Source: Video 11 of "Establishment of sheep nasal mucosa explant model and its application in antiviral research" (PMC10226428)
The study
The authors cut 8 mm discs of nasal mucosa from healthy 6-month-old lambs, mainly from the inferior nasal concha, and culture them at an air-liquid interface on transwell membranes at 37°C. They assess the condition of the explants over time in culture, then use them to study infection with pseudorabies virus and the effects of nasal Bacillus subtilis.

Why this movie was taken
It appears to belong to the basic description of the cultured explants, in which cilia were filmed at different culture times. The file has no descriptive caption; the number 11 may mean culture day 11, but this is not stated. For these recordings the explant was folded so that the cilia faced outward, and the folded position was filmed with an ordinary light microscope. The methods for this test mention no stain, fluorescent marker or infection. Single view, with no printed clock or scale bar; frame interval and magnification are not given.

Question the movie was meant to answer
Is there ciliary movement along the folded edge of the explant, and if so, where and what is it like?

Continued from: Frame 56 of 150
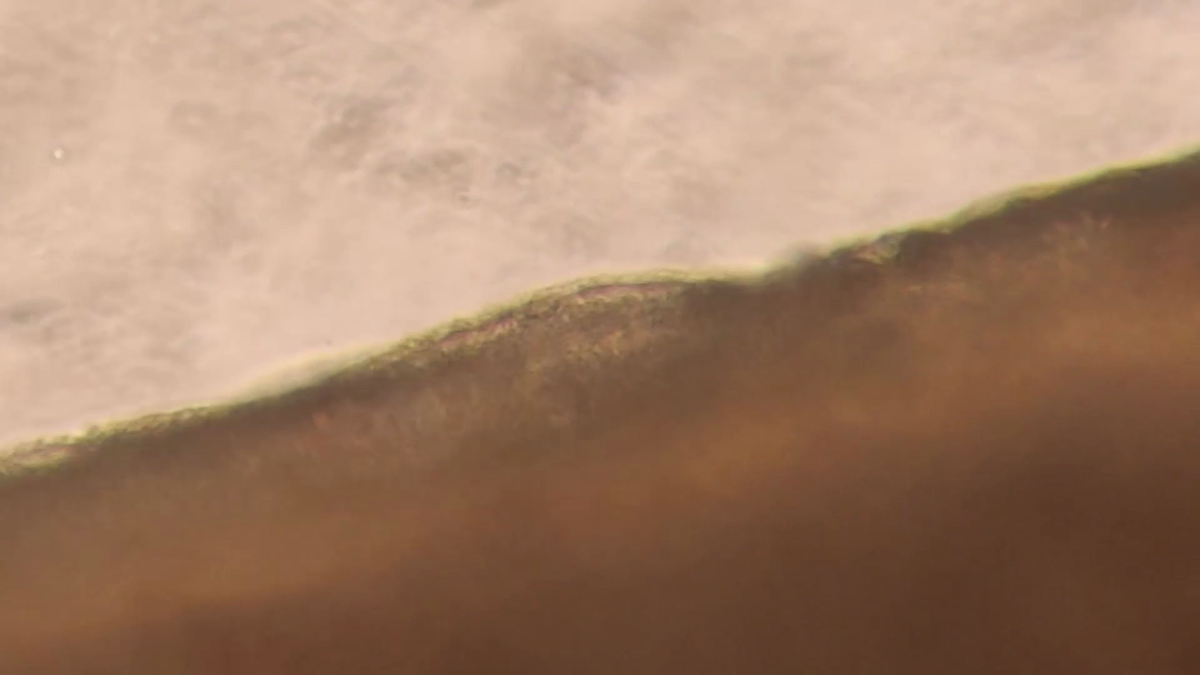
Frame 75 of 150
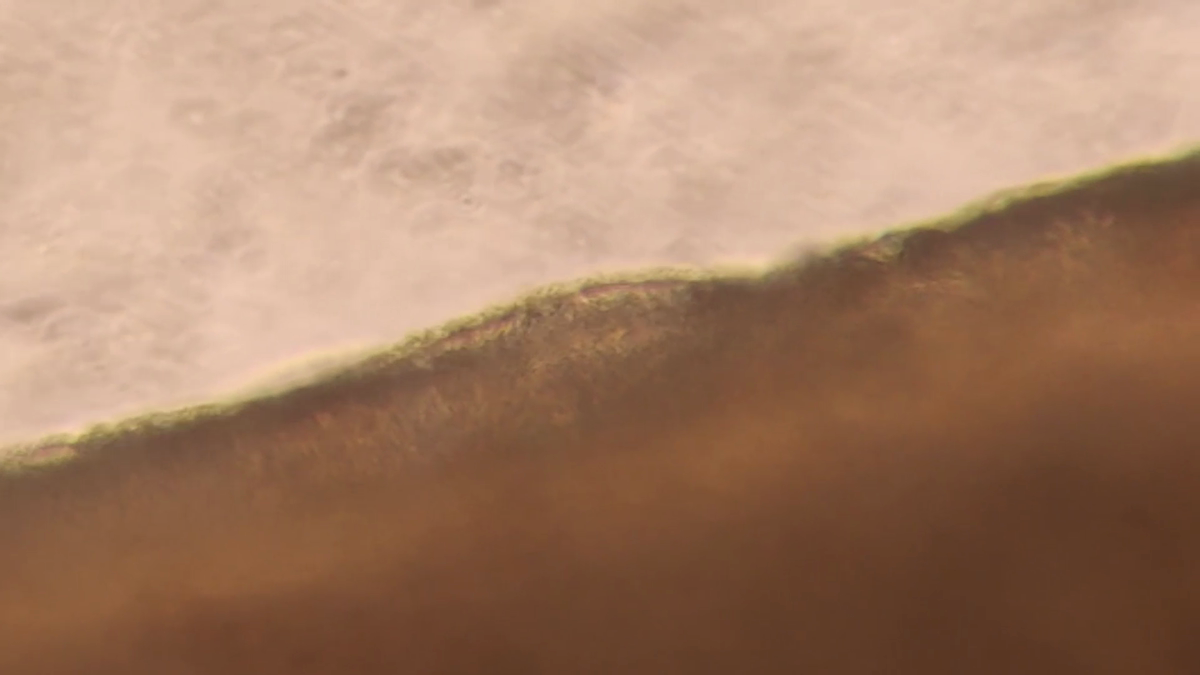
The fluid well away from the mucosa keeps flowing over a longer track. The particle noted last time turns from bright to dark early on, as a particle can when it crosses the focal plane. It then travels parallel to the fold in nearly equal steps of about 1.3% of the field width per frame, while the tissue ends almost where it began. It remains slower than particles seen closer to the epithelium. The older ring-like particle leaves past the upper end of the fold, and large blurred ones drift more slowly, all the same way. One lasting direction and a slower outer flow fit pumping by a ciliated surface better than a fading current from handling, but slow convection is not excluded.

The surface fringe stays active throughout. On the slope below the crest its hair-like edge is redrawn in each successive frame; the lower end does the same, and the rim above the notch varies among smooth, lumpy and double-edged forms. The streaks beneath keep their places. Changes reverse almost from frame to frame, so the beat is probably too fast for this recording to follow, and no stroke can be read.

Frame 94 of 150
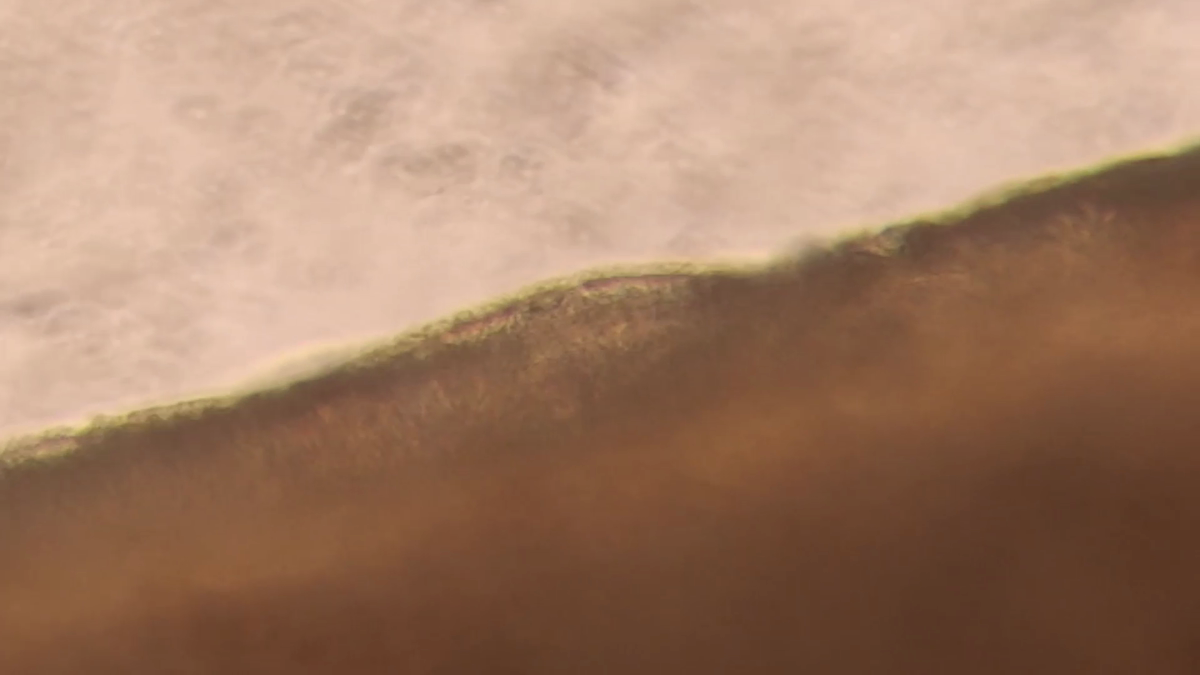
Fluid is still flowing past the mucosa on a shared route. The far particle moves out of view at the start. Another, at first pale and then dark, comes up from the lower end and covers about 1.6% of the field width per frame. It drifts slightly outward over the lower slope, then runs level and begins to near the tissue as the fold rises toward its crest. Tissue and smudges shift only slightly, and together, so flow carries it. Repeated transport along one route means the current has persisted, as continued ciliary pumping would allow; convection remains possible.

The surface layer is just as active as before at the lower end, on the slope below the crest and beyond the notch, where it varies between broad, smooth and double-edged over steadier subsurface streaks. The notch border stays quiet. There is thus no sign that the active stretches are tiring, although beat rate itself cannot be read.

The small shift toward the fluid at the end is mostly movement of the recording, not sway of the fold.

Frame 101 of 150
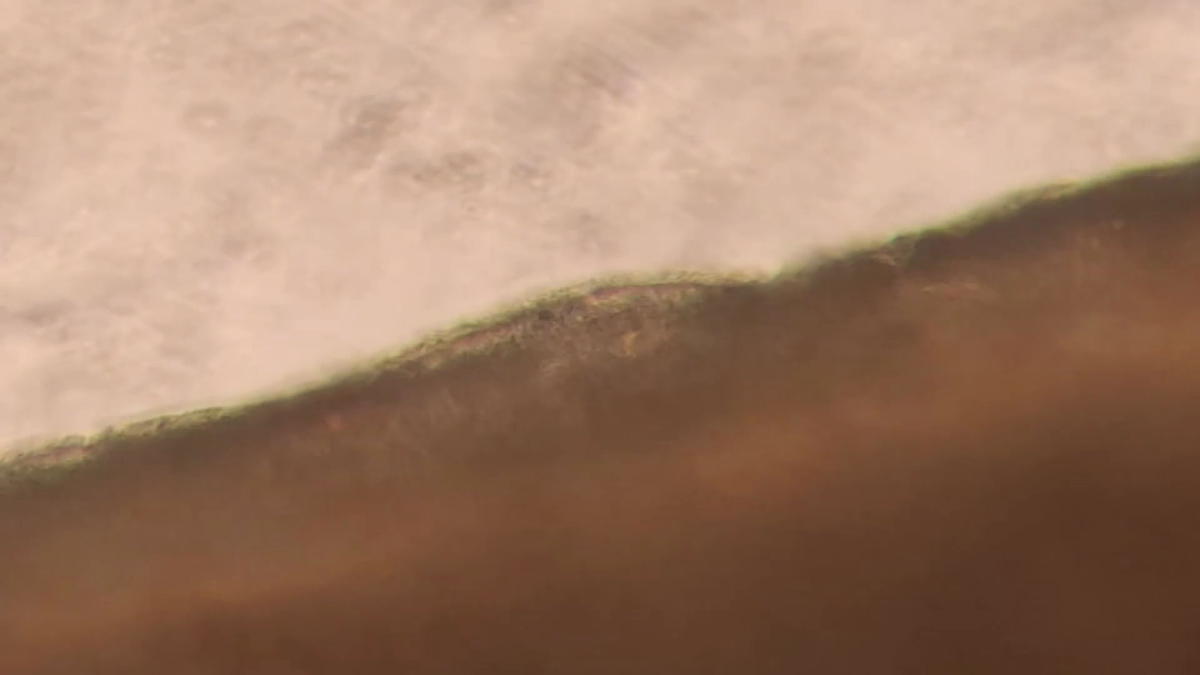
The current still passes the crest. The particle followed in the last interval, fainter now, keeps an almost steady pace, and its path bends back toward the epithelium as it passes over the crest. It ends at about half its earlier distance from the surface. The flow therefore tends to follow the contour of the mucosa, as fluid driven along that surface would, though the fold itself would also guide a current with another source.

The surface fringe keeps fluctuating at the lower end, on the slope below the crest and beyond the notch until the last step. Then the tuft-like streaks beyond the notch nearly vanish and the streaks under the crest give way to a granular texture with bright points, while the fluid-side smudges also soften. A change of focus explains this; living tissue would not remodel so fast, and this last change is no evidence for cilia.

The small shifts of the fold are shared by the smudges and belong to the recording. The epithelial border stays continuous.

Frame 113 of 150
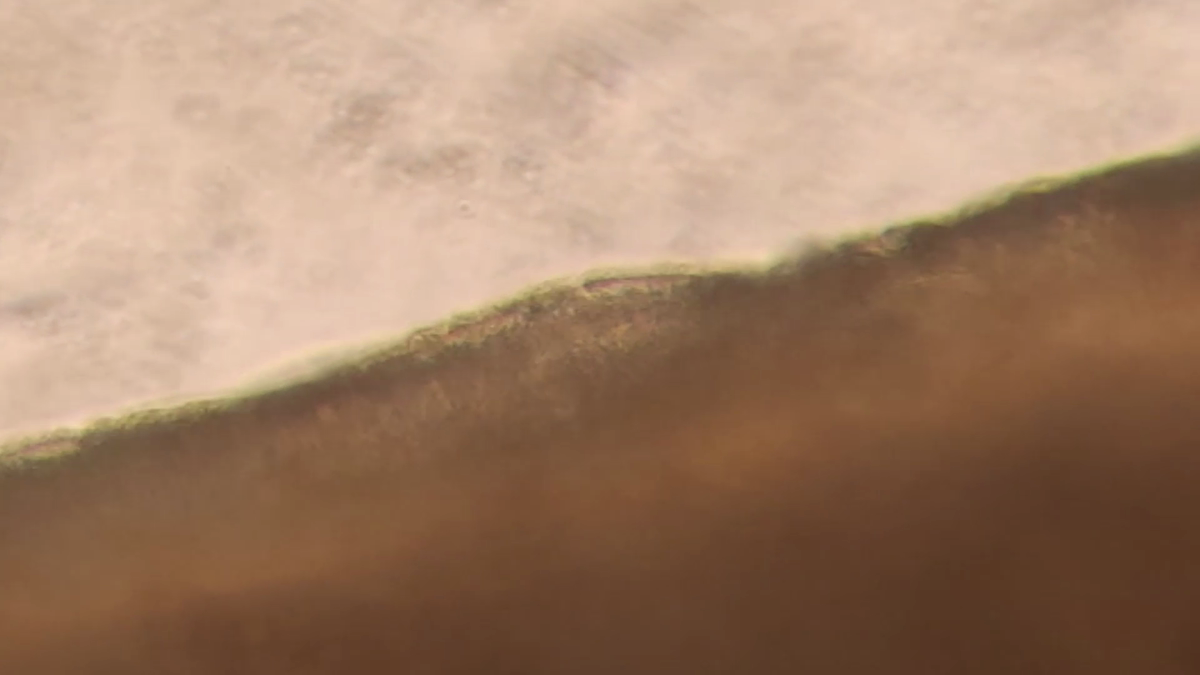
The epithelial surface is intact, and the sudden optical change deepens for a frame and then reverses, which confirms a brief loss of focus. The tuft-like streaks return, the granular texture under the crest becomes streaked again and the lower slope regains its pale swelling. Living tissue would not remodel and restore itself this way.

Flow carries on through it. A small dark particle enters off the lower end and moves toward the crest over several frames in the usual direction, staying level with the epithelium. The earlier, blurred one continues past the crest and the notch, closer to the surface. Two particles moving together along the fold make a persisting current secure, though they do not by themselves identify cilia as its source.

Once focus returns, the lower end and the slope below the crest fluctuate as strongly as before, and the rim beyond the notch again shifts between smooth and double-edged. Because this activity outlasts the focus change and is missing at the notch, beating cilia are the better explanation. The slight movement of the fold is shared by the background and is movement of the recording.

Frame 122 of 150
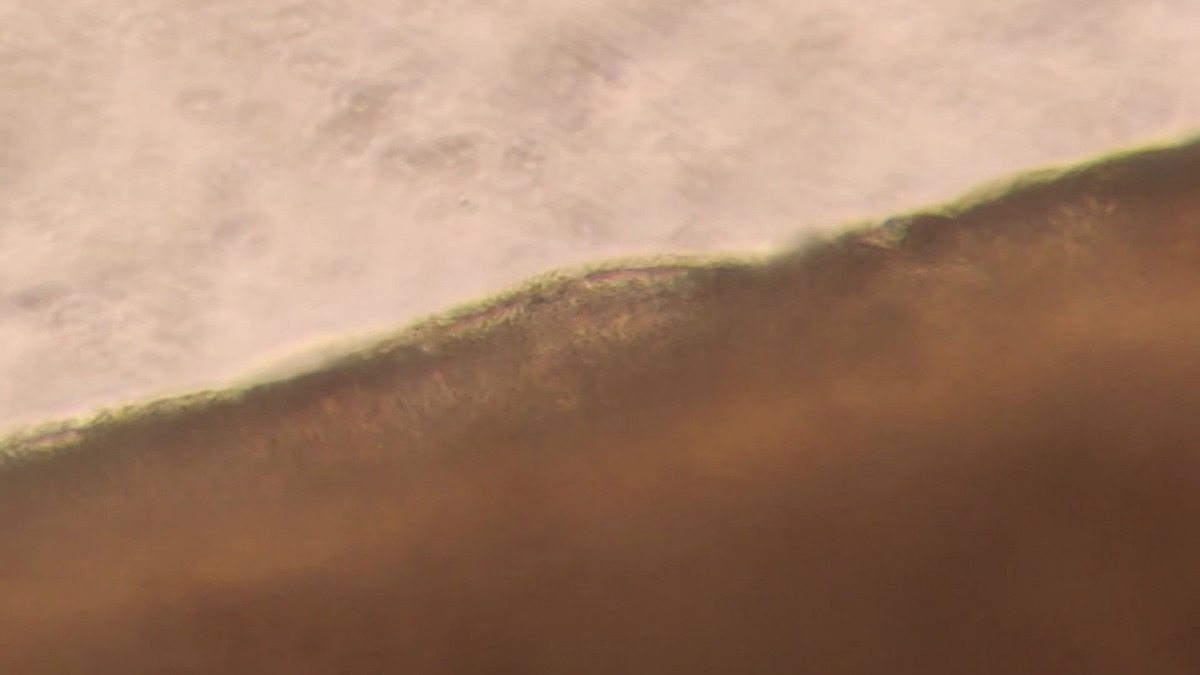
The surface keeps reshaping at the lower end, on the slope below the crest and beyond the notch, while the notch border stays quiet. Beyond the notch the rim is a broad, pale, partly double-edged layer whose inner contour varies over tuft-like streaks that keep their arrangement. Moving cilia with some mucus fit this. A small change in focus may add to the broadening, but cannot explain why only certain stretches fluctuate. No stroke is resolved.

Transport continues as well. The dark particle off the lower slope fades as it moves on, another faint, blurred one passes beyond the notch close to the tissue, and a small bright one comes into view near the crest. All travel along the fold in the usual direction, so the current is present along most of its visible length. This adds to the indirect evidence for ciliary work without excluding convection.

The mucosa and the fluid-side smudges shift by the same amount, so the apparent creep toward the fluid is movement of the recording.

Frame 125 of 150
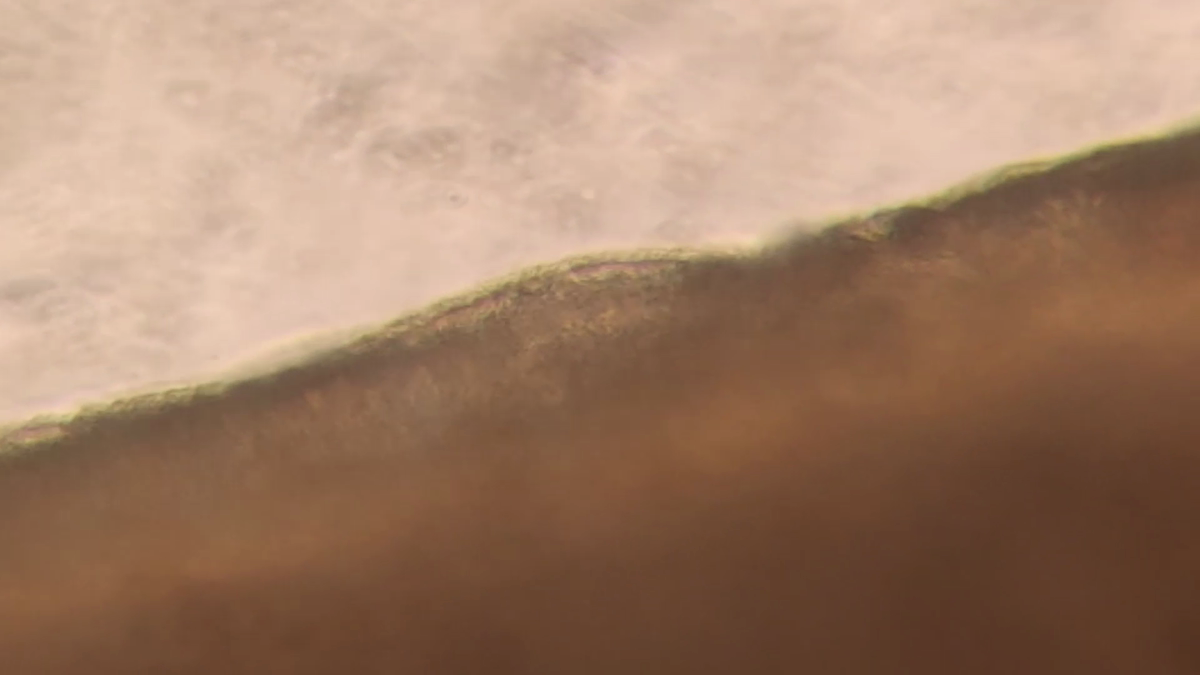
The current runs past the crest: the small bright particle there takes regular steps of about 1.7% of the field width per frame, in the usual direction and at a constant distance from the epithelium. The tissue and smudges meanwhile shift the opposite way along the fold, so movement of the recording cannot produce this travel.

On the slope below the crest, the hair-like fringe stands out and takes a different form in each successive frame. Beyond the notch, the rim goes from broad and smooth to lumpier and more sharply double-edged, while the tufts below keep their arrangement. These changes fit cilia and attached mucus moving at the surface. They are a little larger than usual everywhere, including at the quiet bulge, so the abrupt shift and slight softening of the recording add something here; no stroke is readable.

The apparent advance of the mucosa is matched almost exactly by the smudges, so the explant is not swaying or contracting, and its border stays intact.

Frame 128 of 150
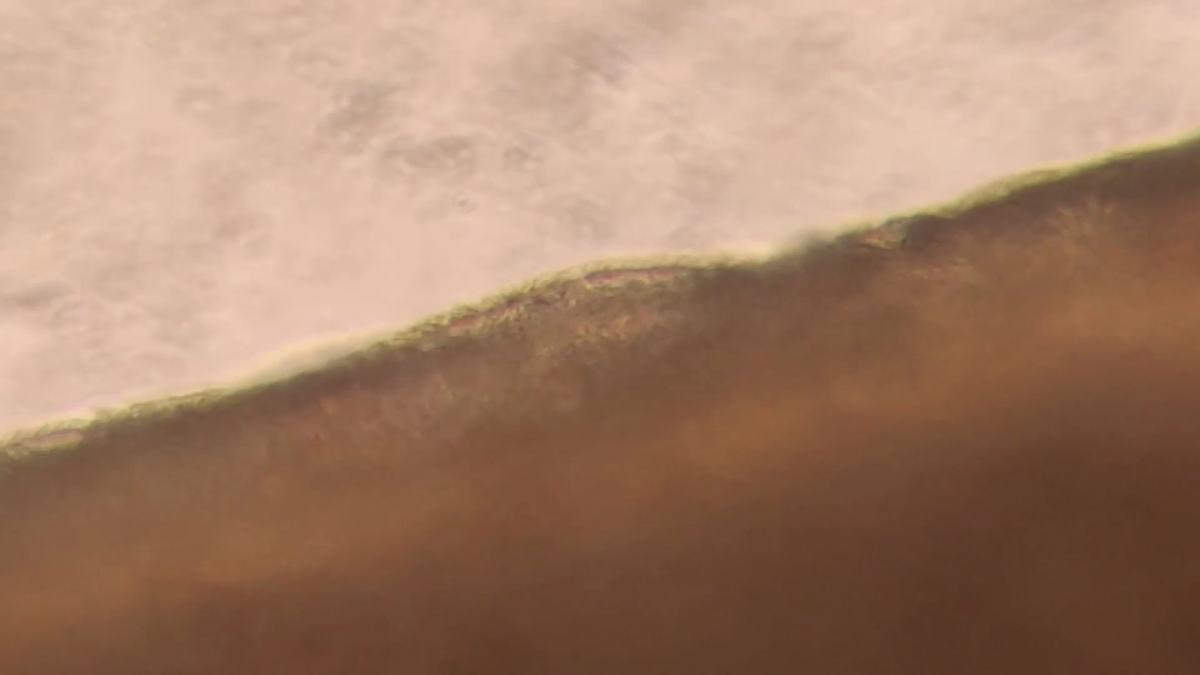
The bright particle above the crest continues along the fold at its previous pace and distance, so the current is still running. Its even steps, despite an abrupt shift of the whole view, fit a sustained push such as many cilia beating out of step would give.

Beyond the notch, the refractile layer goes from double-edged to lumpy, then opens a dark slit and ends smoother, while the tufts below keep their arrangement. On the slope below the crest the fringe is redrawn in every frame. Fast-beating cilia sampled too slowly, perhaps with mucus carried on them, would reshape the layer this way. Focus still varies a little, but the quiet notch shows that this alone does not produce such changes. The sequence contains no repeating stroke.

The mucosa and the fluid-side smudges move back together, reversing the last shift, so this is movement of the recording and contraction is not needed to explain it.

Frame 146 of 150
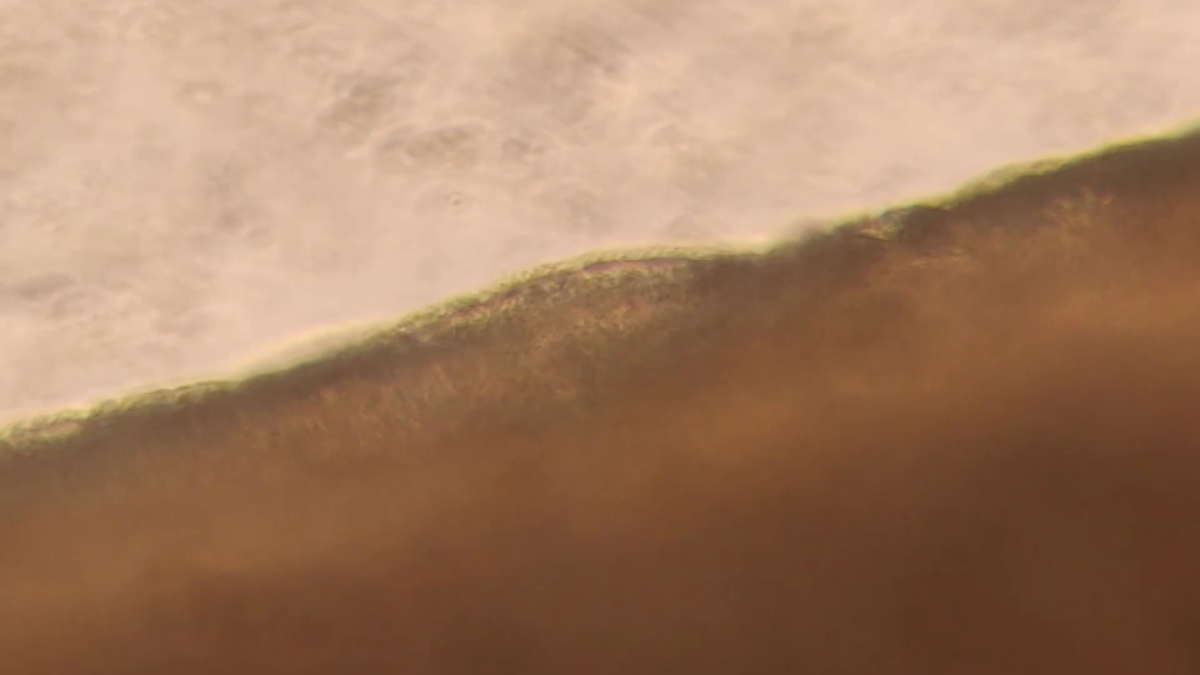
The current now shows along the upper fold. The bright particle fades beyond the crest, and a dark one appears farther along just where it would have arrived, so it is probably the same particle crossing the focal plane. It advances past the tuft-bearing stretch by about 2% of the field width per frame, nearing the epithelium as it goes. This is among the fastest travel in the recording and close to the surface, whereas the slowest clear particle was far out. Such a gradient fits a push from the epithelium, although position along the fold and depth differ too.

The surface itself remains active. Along the lower end the rim varies between lumpy, scalloped and smoother forms around its persistent lens-shaped feature, and the slope below the crest fluctuates as strongly as it did at the start. Focus varies slightly, but the notch stays quiet, so fast cilia sampled too slowly are the better explanation. No stroke is resolved.

The mucosa and smudges creep together, which is mostly movement of the recording.

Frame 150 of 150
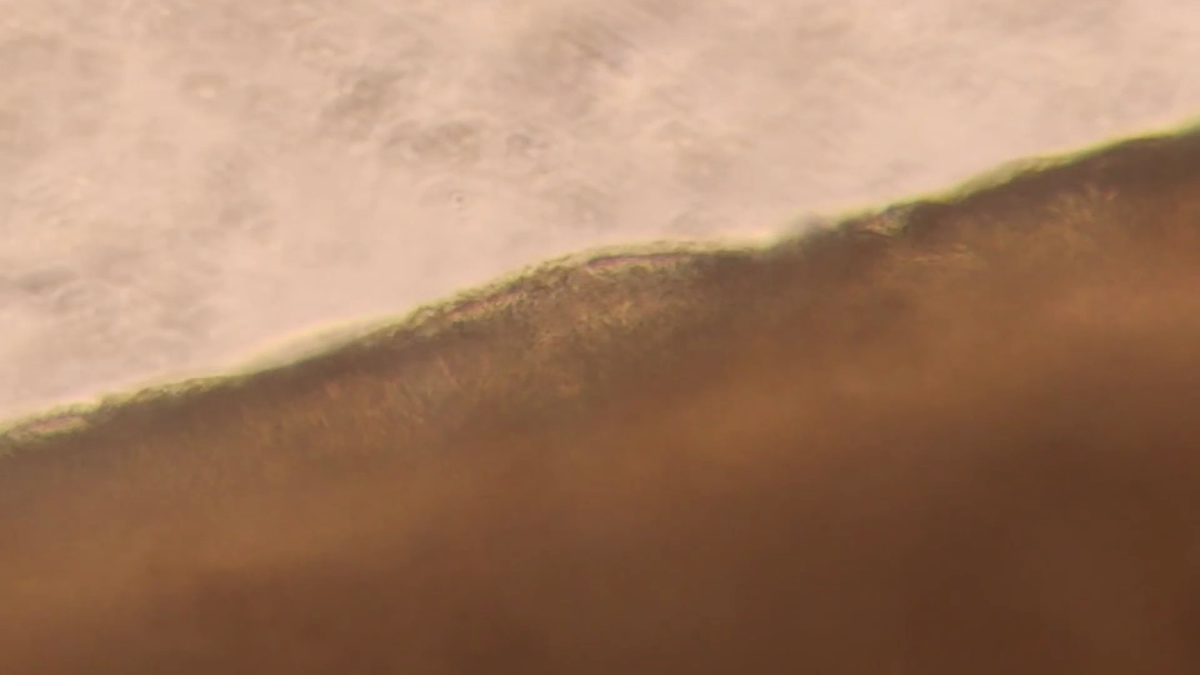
The mucosal surface is still active at the last frame. Along the lower rim the streaked, partly double-edged layer becomes coarse lumps and then finer roughness around the persistent lens-shaped feature, and the slope below the crest fluctuates as strongly as before. The pale swelling and the notch change little. Cilia beating faster than the camera can follow, perhaps carrying mucus, best explain such local, reversing change, although no single stroke can be read. The fold's small advance is shared by the fluid-side smudges and is movement of the recording.

The dark particle continues along the upper fold and closes on the epithelium, so flow also lasts to the end. Over the whole movie the border stayed continuous, three stretches kept reshaping (the lower end, the slope up to the crest and the rim beyond the notch), and every clear particle travelled in the same direction. Together these make ciliary beating likely. Convection could add to the flow, and beat frequency and coordination cannot be read from these frames.

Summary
In nasal mucosa, multiciliated cells use dynein-driven bending to move mucus and trapped particles across the epithelium. Persistent beating in culture would mean these cells still have energy and working axonemes. Throughout the movie (frames 1–150; real time unknown), the visible epithelial border stayed continuous. Its surface layer kept reshaping from frame to frame in three stretches: the lower end, the slope up to the crest and the rim beyond the notch. The tissue just beneath stayed still, and activity did not visibly decline. Particles travelled along the fold in one direction in every part of the movie. One could be followed from frame 3 to about 64 across the whole view; others passed at 40–47, 52–77, about 76–120, 105–119 and 118–150. The apparent retreat until about frame 53 and later return were shared almost exactly by the background smudges, so the recording moved, not the explant. The optical change around frames 101–105 was a brief loss of focus.

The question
Ciliary movement is likely, although individual cilia and strokes are not resolved. It is strongest on the slope up to the crest and at the lower end, where frame-to-frame change is three to four times that at the notch, and weaker beyond the notch (about 2.5 times). The layer is a fine, hair-like or lumpy fringe that roughens, smooths and splits, often reversing from one frame to the next; in the two strongest stretches, neighbouring spots vary independently. An equally sharp border beside the notch is quiet, and a comparably sharp border in another video of the series (Video 10) fluctuates much less, so camera shake, focus or compression alone do not explain it. Mucus carried by cilia may contribute. The lasting one-way current supports pumping, but cannot assign it to one patch, and convection may add to it. Beat frequency and coordination cannot be determined because the beat appears undersampled and the frame interval is unknown. The notch and the blurred bulge cannot be called cilia-free.

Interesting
First, flow reached far from the epithelium but was slower there. A distant particle covered about 1.3% of the field width per frame (52–77), others nearer about 1.7% (40–44, 122–126), and one near the upper fold about 2% (137–146). This fits a push from the surface; in human nasal samples, bead speed falls with distance from the cilia (PMC5510807). Confidence is moderate, because depth and position along the fold differ. Tracking beads at several distances, with a dynein inhibitor and a fixed explant as controls, would test this.

Second, one particle curved into the active slope below the crest and vanished there (frames 1–6), while others ran parallel to the fold. Cilia may draw fluid in at that site, or mucus may capture particles. Confidence is low, because the particle may only have passed behind the edge. Three-dimensional bead tracking with mucus labelling would distinguish these.

Third, surface activity is patchy and stops abruptly at the bulge and the notch. This could reflect patchy ciliation, mucus cover, culture damage or cilia hidden out of focus. Confidence in the pattern is high, and in its cause low. High-speed imaging at controlled focus, followed by acetylated-tubulin and mucin staining of the same stretches, would test it.

